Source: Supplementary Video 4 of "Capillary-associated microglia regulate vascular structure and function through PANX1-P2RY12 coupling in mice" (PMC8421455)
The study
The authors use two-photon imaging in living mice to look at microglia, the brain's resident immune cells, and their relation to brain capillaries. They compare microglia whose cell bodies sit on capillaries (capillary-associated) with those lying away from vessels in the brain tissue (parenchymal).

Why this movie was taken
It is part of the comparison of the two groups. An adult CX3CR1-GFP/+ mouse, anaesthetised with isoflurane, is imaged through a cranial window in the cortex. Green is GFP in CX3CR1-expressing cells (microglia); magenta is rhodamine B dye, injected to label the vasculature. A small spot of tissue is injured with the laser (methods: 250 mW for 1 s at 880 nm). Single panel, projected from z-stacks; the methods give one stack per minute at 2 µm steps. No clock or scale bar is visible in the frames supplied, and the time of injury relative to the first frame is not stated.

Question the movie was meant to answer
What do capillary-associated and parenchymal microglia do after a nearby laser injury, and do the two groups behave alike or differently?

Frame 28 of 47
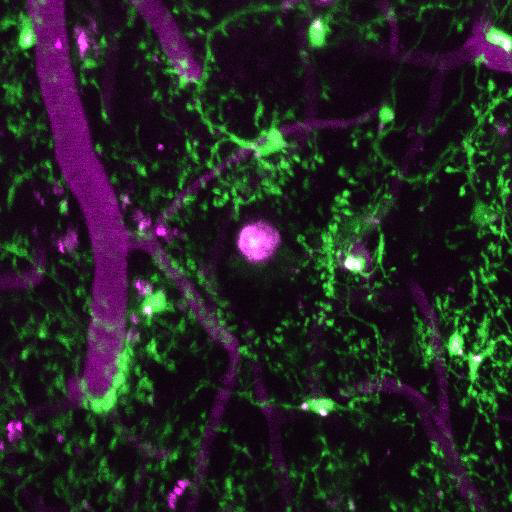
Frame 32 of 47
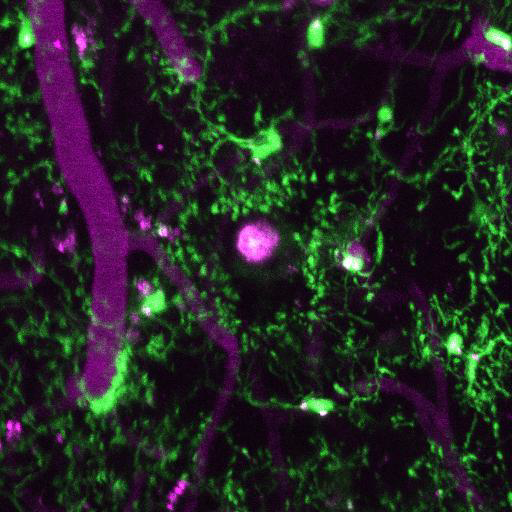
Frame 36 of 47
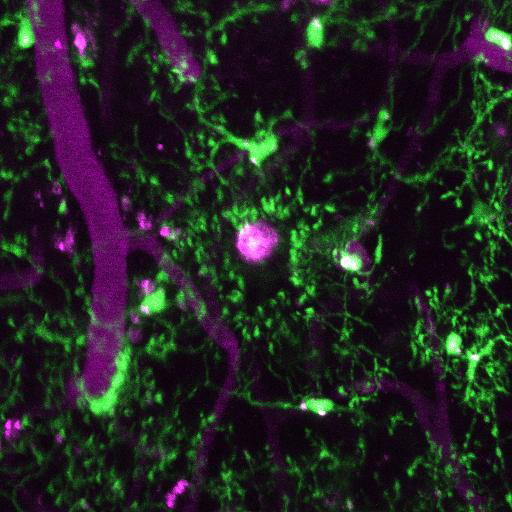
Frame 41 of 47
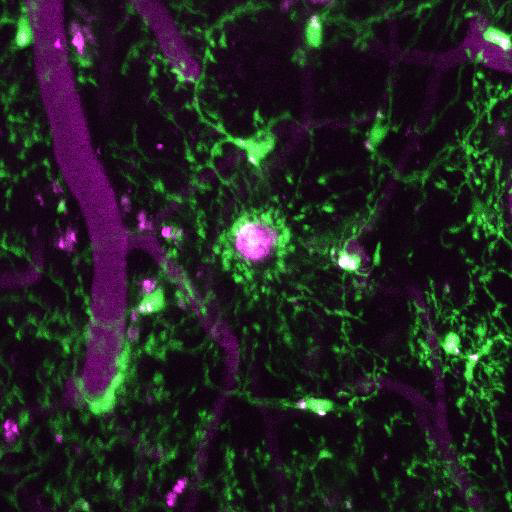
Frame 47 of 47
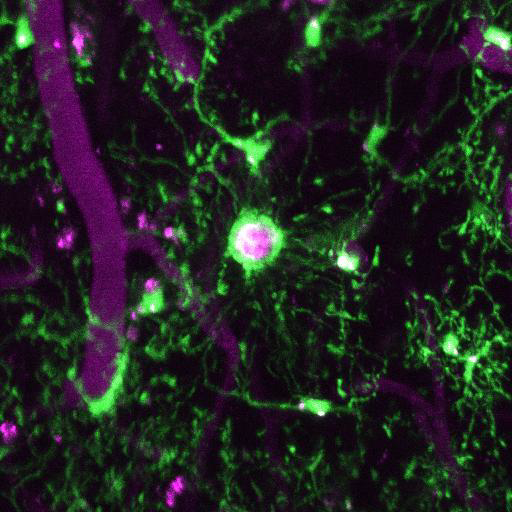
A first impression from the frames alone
Two microglial somata on the same capillary reshape and shift toward the wound, one after the other, while a closer soma off that capillary stays put. Seen: the capillary-associated soma becomes triangular with its apex toward the lesion from about frame 30. From about frame 33 the rounded soma pours into a wound-facing lobe and ends about one soma width away by about frame 38. The soma beside the large vessel, nearer the wound than the second one, shows no comparable move. Known: somata mostly stay put in the first half hour after a laser wound while processes do the work. Inference: the tension of many processes attached to the shell, early migration, or loosened attachment to that capillary could each explain it. Distance alone does not predict who moves. This is the only visible candidate for a difference linked to vessel position, and it rests on two cells.

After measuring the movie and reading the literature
Two brain immune cell bodies shift after wounding
In one movie of a laser wound in a living mouse brain, 2 of the 6 microglial cell bodies compared with a distant reference cell change shape and shift by about 6 micrometres in the flat image, while another cell that the authors seem to mark as sitting on a capillary stays put, so sitting on a capillary does not by itself explain who moves.

The decisive test, following these cells in depth, cannot be run on a projection. There is also no second wound movie, so nothing here has been repeated.

Microglia answer a laser wound mainly by sending processes while their cell bodies stay put. In this field 2 of 6 tracked cell bodies shift by about 6 µm; the other 4 move 0.8 to 5.1 pixels. Before the wound all of them hold their place to within 1.4 pixels.

The farther mover, B, is the clearer case. Over frames 31-43 a round rear lobe empties (area 181 to 0) while a wound-facing lobe fills (6 to 231). A neck between them brightens and dims in step, and the order holds at three thresholds. The surroundings just right of B show no sudden change during frames 33-38. This looks like a cell body passing into its own process. Two things count against it: the summed signal is not constant (44, 54, 40), and its leading granule makes a jump at frames 29-30.

That jump matters because something else happens then. The capillary near A loses about half its signal and blurs, and three areas of the upper field, one far from both cells, become less like themselves over frames 28-31. The lower field does not. A local depth shift is therefore a real rival, above all for A, whose reshaping begins at that time. A also moves about half sideways, toward its thick process, not straight to the wound. I give soma transfer about 65% for B and 45% for A.

The link to capillaries is not supported. In Fig. 3g the authors give A and D the same arrow, which in panel c means capillary-associated. D is as close to the wound as A, yet moves only 5 pixels, after being pushed out 15, which fits recoil. So 1 of 2 arrowed cells moves, 0 of 2 arrowhead cells move, and B is unmarked. A larger study found no difference in soma mobility between capillary-associated and other microglia after microbleeds.

The paper scores only processes after injury and does not mention these shifts, although its 30 min panel shows them. The nearest work I opened reports migration toward laser lesions starting hours later in remote cells, with near cells not travelling far. What is left as new is a minutes-scale view of one, perhaps two, short early soma shifts. Cause, force and persistence are untested. Raw stacks from the paper's other injured mice would show whether it is common.

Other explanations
1. Depth change or tilt: about 40% for A, 20% for B. For: capillary fade and blur at frames 28-31 with a dip in scene similarity in three upper-field tiles including one far from both cells; B's granule jumps at the same time. Against: lower-field tiles do not dip, and B's lobe exchange lasts about 12 frames with neck brightness rising and falling, well after that step.
2. Passive tissue recoil: probably most of D's move, minor for A and B. For: D is pushed out 14.6 px and drifts back. Against: A had been displaced only about 3 px, and landmarks around B move 4-5 px, not 21.
3. Pulling by the many processes on the wound shell: untested. For: strands fan from A's apex in late frames. Against: A starts before the shell closes, and 47 degrees off the wound.
4. Capillary contact sets mobility: about 10%. Against: D; and PMC10629543 found no difference between capillary-associated and other microglia.

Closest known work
Nearest, opened: PMC13476746, laser lesion in Cx3cr1-gfp cortex. Processes extend in the first hour; somata migrate later, remote cells from about 8 h, mean 3.1 µm/h; near responders do not migrate far; leading-process polarisation occurs in the first hours. Same lesion type and genotype. Left as new: a minutes-scale view of one soma exchanging lobes (1 cell, B), with a second weaker case (A). A 6 µm shift does not contradict 'not far'.
Opened: PMC10629543, laser microbleed in adult cortex; more mobile somata over 24 h, no difference between capillary-associated and other cells. Differs: 12 h intervals, and it counts moves under 7.46 µm in 12 h as not mobile, so A and B would not count there.
Opened: PMC4424843, amoeboid-like movement near the injury in LPS-primed microglia. PMC7982483 (review, by keyword): nothing matching found.
Not opened: the juxtavascular study in neonatal rat hippocampus cited by the source, and Smolders et al. 2019 on microglial migration cited by PMC13476746. These could already hold the same event.

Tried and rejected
Whole-field drift as the cause: 2-5 px only. One uniform stack jump: lower-field tiles and other vessels do not change, but an upper-field step at frames 28-31 was found and is kept as a rival. 'Closer cells move' and 'capillary cells move': D is as close as A, carries the same arrow, and stays. 'A heads straight to the wound': nearly half sideways. 'B's signal is conserved': not so, 44 to 54 to 40. First tracker jumped between lobes and confused H and I; not used for these. Repeat: no other wound movie.

